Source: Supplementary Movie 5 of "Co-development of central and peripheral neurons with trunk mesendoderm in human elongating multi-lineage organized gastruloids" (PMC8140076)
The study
The authors grow EMLO gastruloids, 3D stem cell aggregates, from human induced pluripotent stem cells, follow their tissues over about 40 days, and test whether they can be used for drug studies on neurons, including opioids.

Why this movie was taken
It is part of a calcium imaging test of an opioid drug. EMLOs (line H3.3.1) were dissociated at day 22, grown as flat adherent neuronal cultures for 10 days, and loaded with Fluo-4 AM, a dye that brightens when calcium inside the cell rises. This recording was made in BrainPhys medium after adding 1 μM DAMGO, a selective mu opioid receptor agonist; a baseline recording without the drug is a separate movie. Single panel, greyscale wide-field fluorescence, 20x objective. Stated acquisition: 50 ms exposure every 200 ms for 1.5 min, played at 17 frames/s. The file has about 113 frames, so it may hold only some of the acquired frames (about 0.8 s apart if it spans 1.5 min). No clock or scale bar is visible.

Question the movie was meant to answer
What do calcium signals in the neuronal cell bodies look like with DAMGO present, and how many cells show repeated transients?

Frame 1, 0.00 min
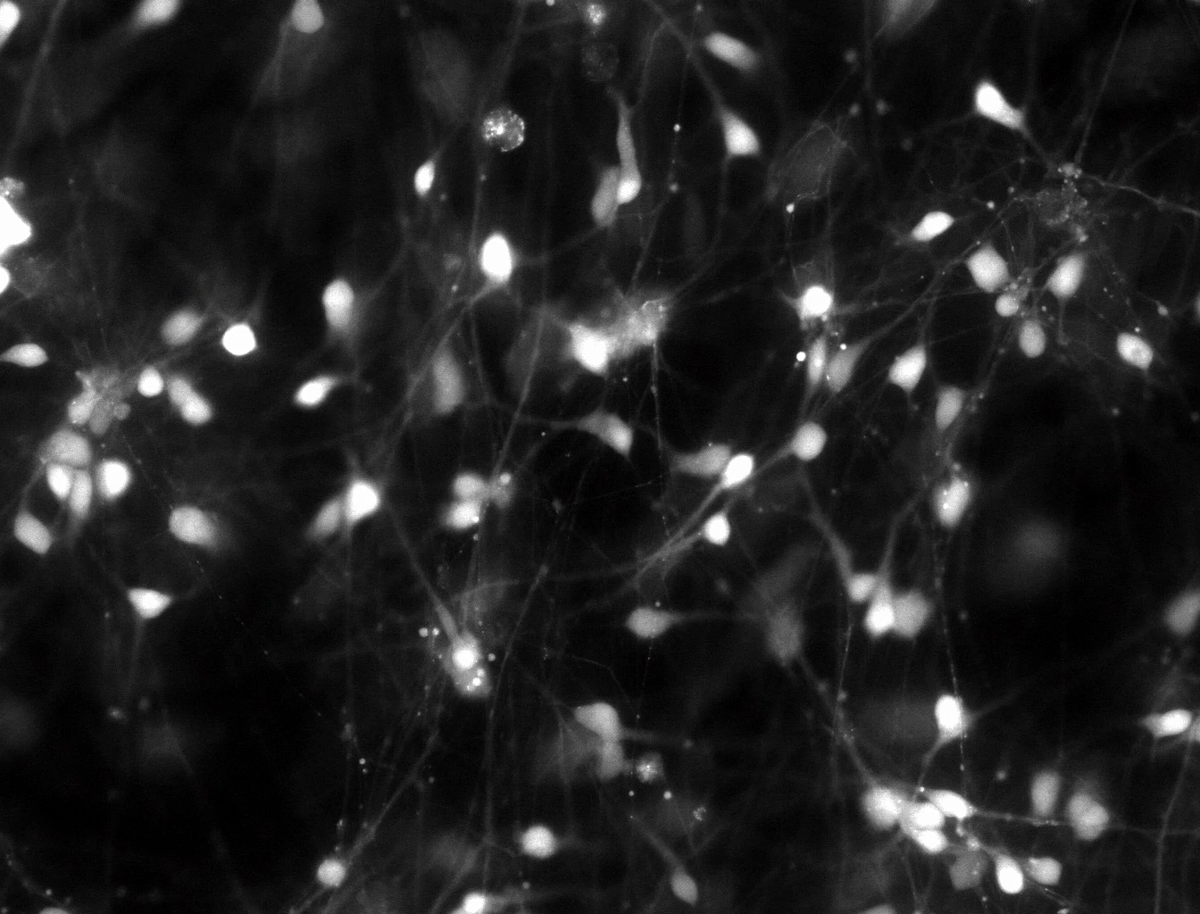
These are human neurons from EMLO gastruloids, replated as a flat culture, where their compact cell bodies sit singly or in small clusters and send out thin neurites, some beaded and some bundled along shared paths. Large, dim, flattened shapes beneath them are probably non-neuronal cells or neurons out of focus, and the granular round bodies are probably dying cells or debris.

In neurons generally, firing opens voltage-gated calcium channels, calcium floods the cell body within milliseconds, and pumps and exchangers clear it over about a second or more. Fluo-4 reports this as a fast rise and slower decay. DAMGO, already present, activates mu receptors, whose Gi/o proteins are known to open GIRK potassium channels, inhibit presynaptic calcium channels and lower cAMP. Receptor-bearing neurons should therefore fire and release transmitter less, although quieting inhibitory neurons could release others to fire. The test is which cell bodies still show repeated transients.

At this moment the neurons are dye-loaded and most keep smooth outlines and intact processes, consistent with a largely viable culture. Their brightness varies widely, but one frame cannot separate high calcium from dye loading, cell thickness or focus, so neither activity nor a drug effect can be read yet.

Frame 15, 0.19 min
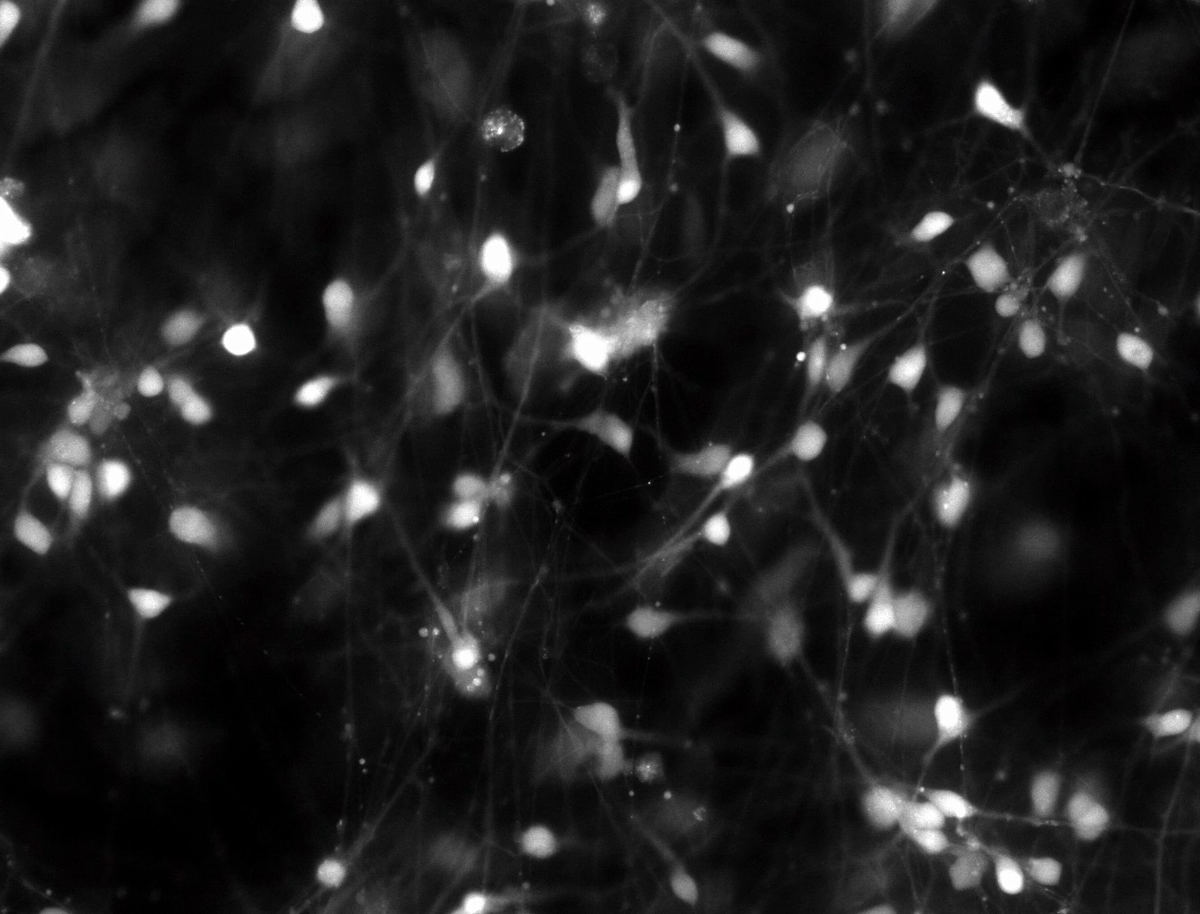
Over these 11 seconds most neurons stay quiet, while a few cell bodies raise their calcium separately. The upper-edge cell body changes most: it climbs between about 0.05 and 0.13 min and then stays bright, near the top of the recordable range. A burst of firing through voltage-gated calcium channels is the likeliest source, though release from internal stores could also do it. Its recovery has not been seen, so it cannot yet count as a repeated transient. A cell in the lower-right cluster steps up by about 30% within two frames near 0.10 min, and one below the left-hand group rises by about a fifth and recovers within roughly five seconds, closer to what a short burst of spikes would give.

Most other cell bodies that are in focus lose about a tenth of their signal. Dye bleaching probably explains much of this, since fluorescent debris fades as well without blurring, so the slow decline should not be read as falling calcium. No wave or synchronized flash crosses the culture. Such sparse activity fits mu receptor inhibition, but immature or weakly connected neurons would look the same without the baseline recording.

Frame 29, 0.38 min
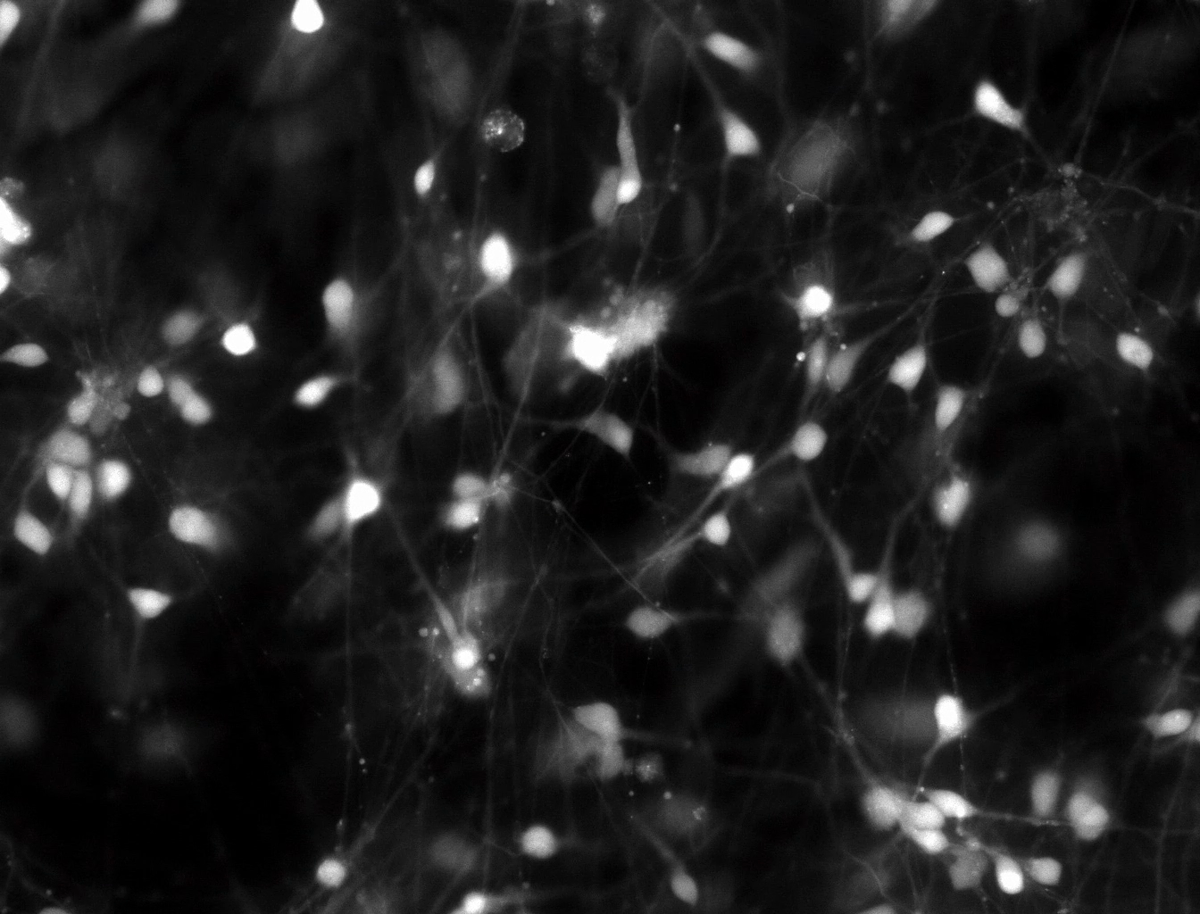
A second neuron, in the left-central part of the culture, now raises its calcium. Its cell body steps up near 0.26 min within about two seconds and climbs a little further to about 0.35 min, while the dimmer cell touching it barely changes. A single spike's calcium would normally be mostly cleared in that time, so sustained firing, a long depolarization or store release is more likely, although near-saturated signal could hide a partial decay.

Within two or three seconds of the cell body, thin processes that lead back to it also brighten. One passes the small nearby cell cluster and runs on toward the lower right; another climbs to the upper edge, branching over a dim flattened cell. They are probably this neuron's own axon and branches, filled as spikes invade them.

Smaller rises of about 10 to 15% appear in a neuron near the upper edge and in a small cell of the upper-right group, and the cell below the left-hand group responds again, a weak first repeat. The upper-right neuron fades faster than its neighbours, perhaps clearing calcium from earlier. The upper-edge neuron remains bright. DAMGO has therefore not silenced every neuron, and these cells may lack mu receptors.

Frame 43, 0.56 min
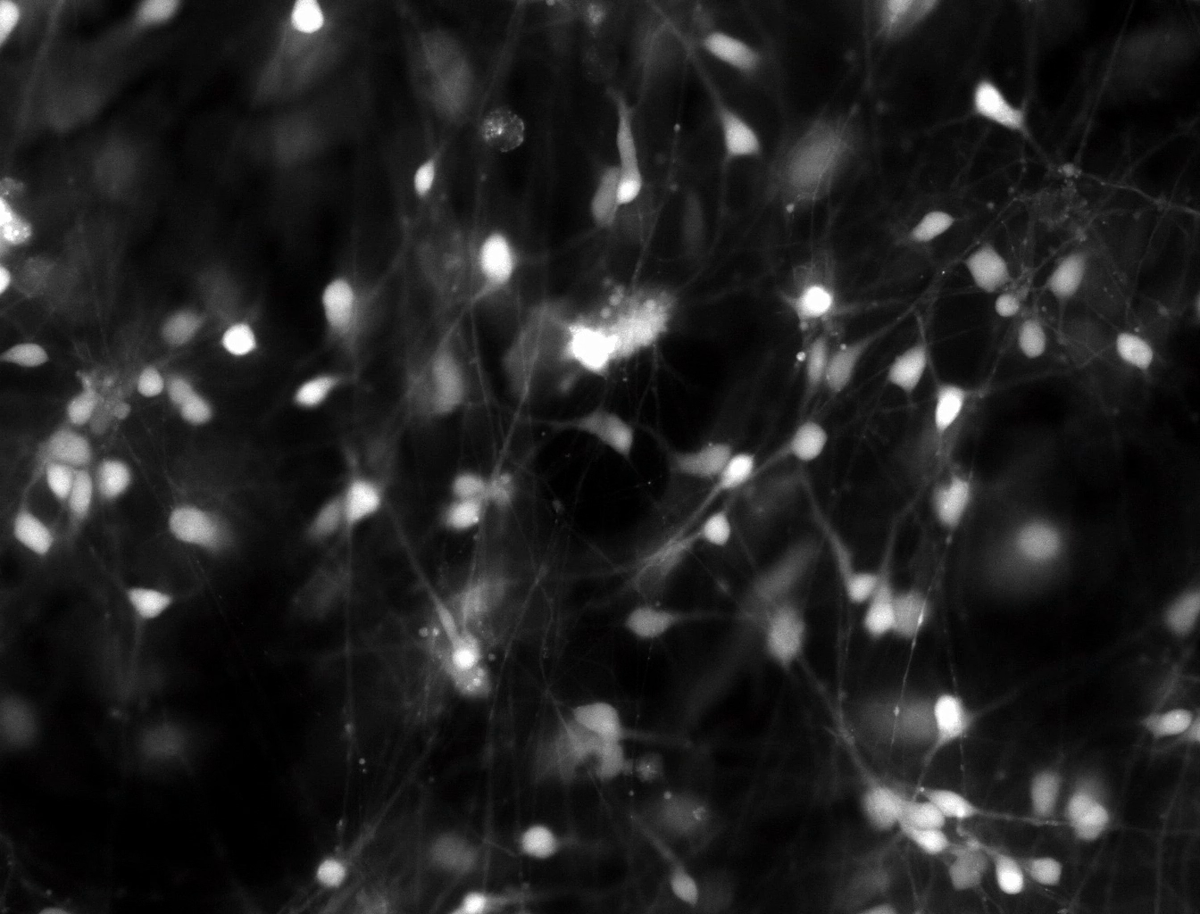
The left-central neuron is now clearing its calcium: its margin dims from the start of the interval, and its saturated centre follows after about eight seconds. By the end it is back near its earlier level, and the processes that lit up with it have faded too. This completes one transient. A fast rise followed by such slow recovery fits a burst or long depolarization better than a single spike, with pumps and exchangers removing the calcium afterwards.

A third neuron, right of centre, has been climbing slowly and then jumps within one frame at about 0.51 min and remains high; the ramp before the jump may be a slow depolarization reaching firing threshold. A thin, beaded neurite running below it lights up at the same time, probably its axon filled with calcium as spikes travel along it. Within about two seconds, the small cell of the upper-right group responds a second time, and the upper-right neuron begins to rise after fading since about 0.19 min. Shared input or a synaptic connection could link these neighbours, but coincidence is possible.

An out-of-focus round cell nearby rises more gradually, perhaps through store release. The upper-edge neuron remains bright. Under DAMGO, activity stays local, with no flash across the culture.

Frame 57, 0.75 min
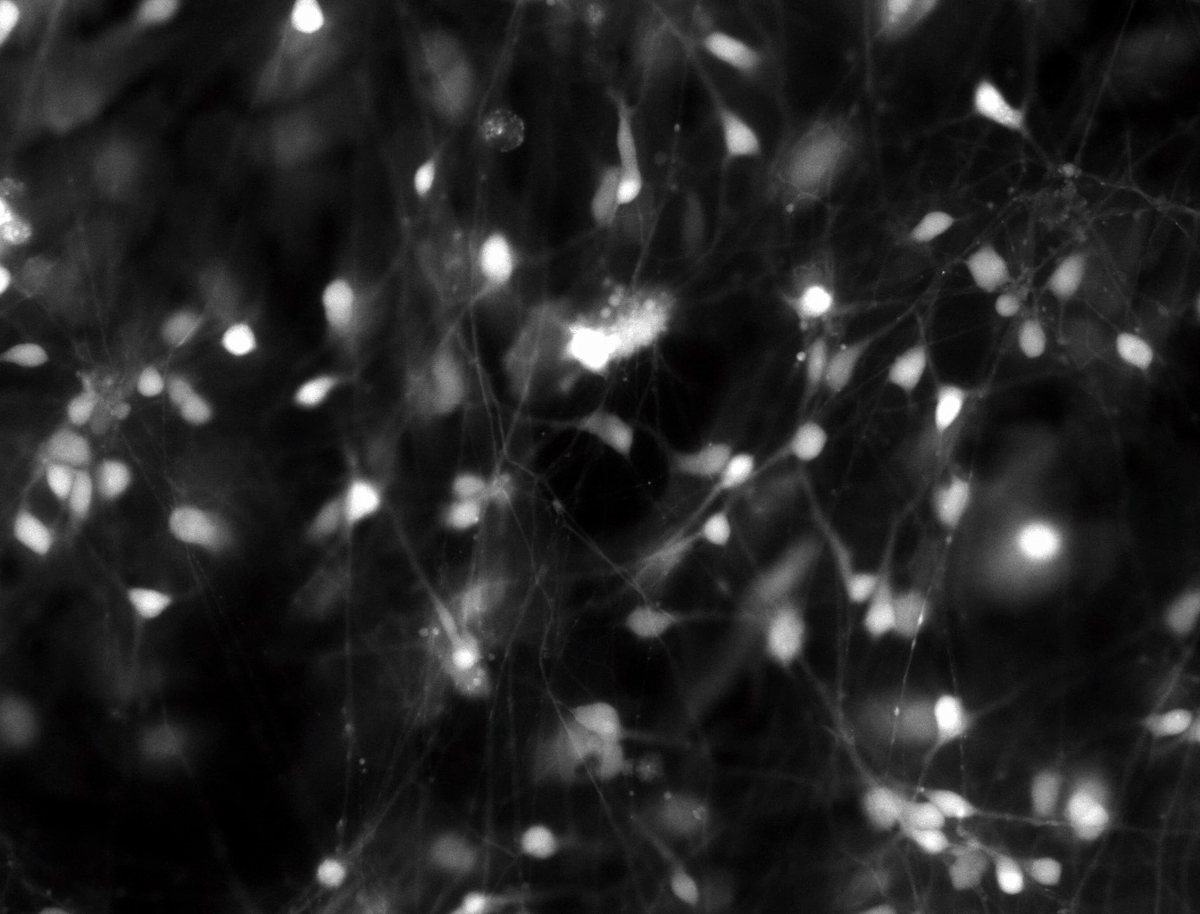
The left-central neuron responds again: its calcium turns upward at about 0.62 min, rises by roughly a quarter over five seconds, and then begins to clear. The processes leading from it brighten with it once more, which strengthens the reading that they are its own axon and branches and that spikes drive both. This is the clearest repeated transient so far, so DAMGO has not stopped this neuron from firing in bouts.

Just before this, at 0.59 to 0.60 min, a different long branched neurite through the centre lights up along its length within a frame or two, stays bright for several seconds and then fades. Near-simultaneous filling suggests propagating spikes opening calcium channels, but its cell body cannot be identified.

The round, out-of-focus cell at the right keeps raising its calcium, with its centre saturating near 0.71 min. The broad glow around it rises along with it, so this is probably the cytoplasm of one flattened cell around its nucleus. So slow a climb suits IP3-driven store release with calcium entry, as in glia or progenitors, better than a spike. The soma beside a blurred elongated cell and a round cell at the lower right also climb gradually. The third neuron, its beaded neurite and the upper-edge neuron remain bright.

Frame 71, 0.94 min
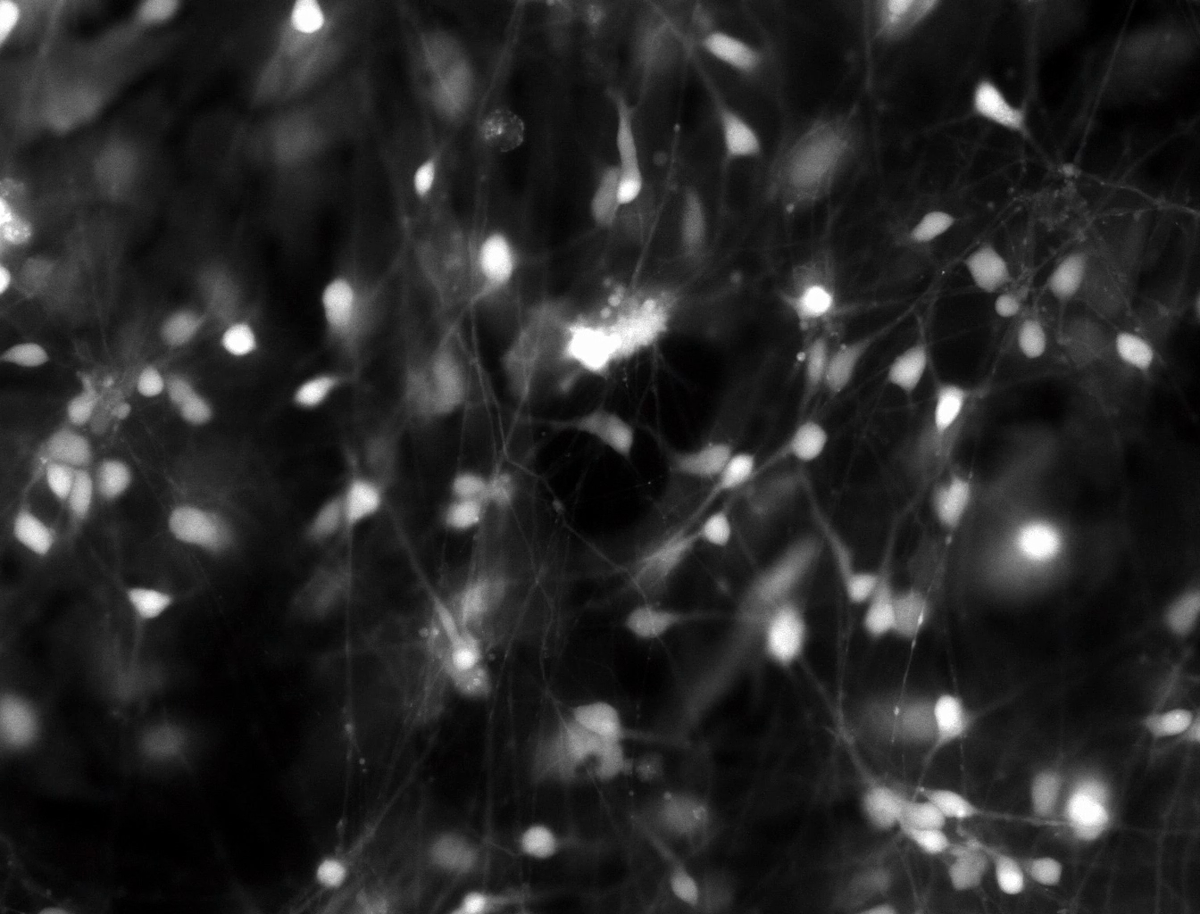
A flattened cell above the centre now releases calcium, and the signal spreads through it. Its lower part brightens first, at about 0.90 min, and its spindle-shaped centre, probably the nucleus, more than doubles in signal over the next three seconds. A rise that travels within a broad, thin cell fits IP3-driven store release in glia or a progenitor, a pathway mu receptors would not necessarily quiet.

Slower rises continue elsewhere. A blurred round cell at the left edge climbs steadily, as does the round cell body beside the lower-right neuronal cluster. The soma beside the blurred elongated cell climbs further over several seconds, and the elongated cell rises with it, suggesting store release or prolonged firing rather than a single spike.

Among neurites, the long branched one through the centre fades and then lights up again near 0.84 min, a weaker second response about 20 seconds after its first, probably from another bout of spikes in its unidentified parent neuron. The left-central neuron clears its calcium again through the whole interval, with its bright third-neuron counterpart on the right still high. The right-hand round cell holds its plateau. Activity is still scattered, without a flash across the network.

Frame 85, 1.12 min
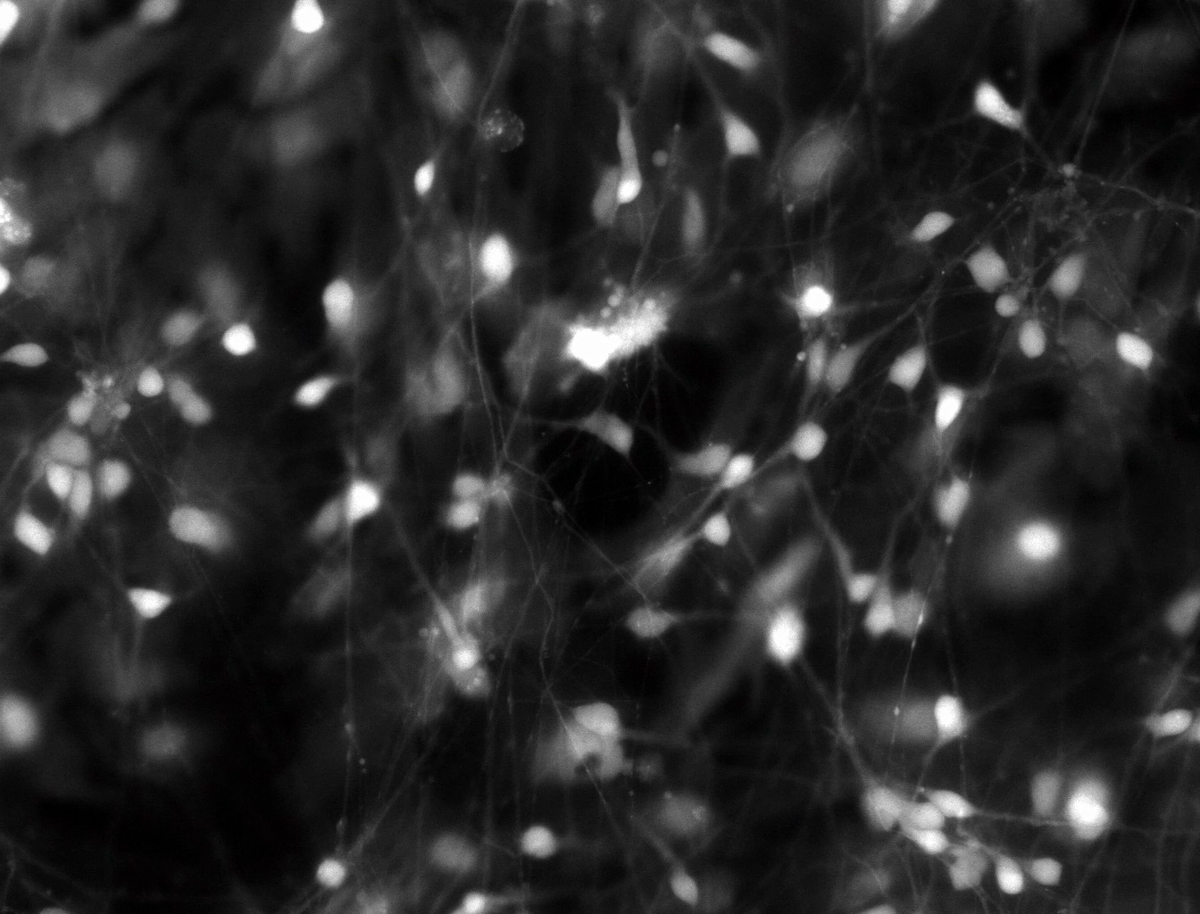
The left-central neuron raises its calcium a third time, starting at about 0.99 min and rising by about a fifth over the next several seconds. Its rises have begun about 22 seconds apart, and its processes brighten with it again, so it is probably firing in slow, regular bouts despite DAMGO. This one climbs more gradually at its end and has not cleared by 1.12 min.

Within a frame or two of that rise, near 1.01 min, a thin neurite running from the upper edge down through the centre-left brightens along a long stretch and then fades over several seconds. It follows a different upper course from the long central neurite that lit up near 0.6 min, which does not respond now, so it is probably another axon; its parent soma cannot be identified.

The flattened cell above the centre finishes brightening toward its upper end, peaks, and begins to recover. From about 1.09 min, flattened cells near the right edge start their own rise, probably store release. The right-hand round cell dims slightly from its plateau, suggesting that its pumps are beginning to outpace calcium supply, while the lower-right round cell stays high. Most neuronal cell bodies hold steady, and no network-wide flash appears.

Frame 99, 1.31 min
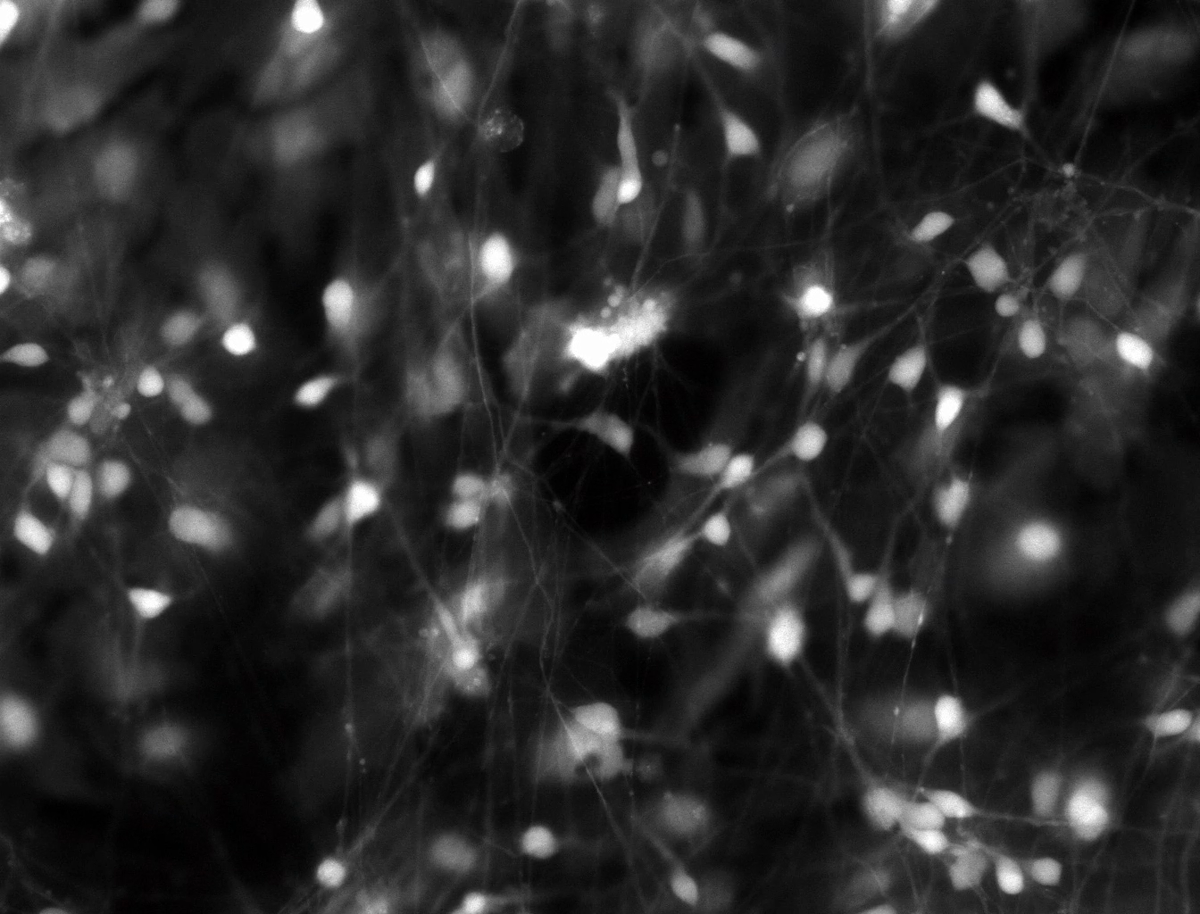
Recovery dominates in several slow responders: the right-hand round cell dims steadily across these 11 seconds, the lower-right round cell by the neuronal cluster falls from its peak, and the flattened cell above the centre loses much of its signal. Calcium removal by pumps and exchangers is therefore outpacing supply in all three. In the right-hand cell, a climb over many seconds and a still slower fall support store release, although prolonged firing remains possible.

At the right edge, by contrast, the rise in flattened cells spreads upward from one area to the next over about ten seconds. A slow front crossing broad cells fits a glial-type calcium wave, passed on through gap junctions or released ATP, but neither the cell type nor the route can be seen here.

Among neurites, one near the upper edge lights up at about 1.19 min, and a process through the small lower-central cell group follows near 1.28 min. The long centre-left neurite, after fading, lights up again at 1.29 to 1.30 min, so it too has responded twice, about 17 seconds apart, probably to bouts of spikes. The left-central soma stays on its third plateau. Most neuronal cell bodies hold their signal, so activity remains sparse.

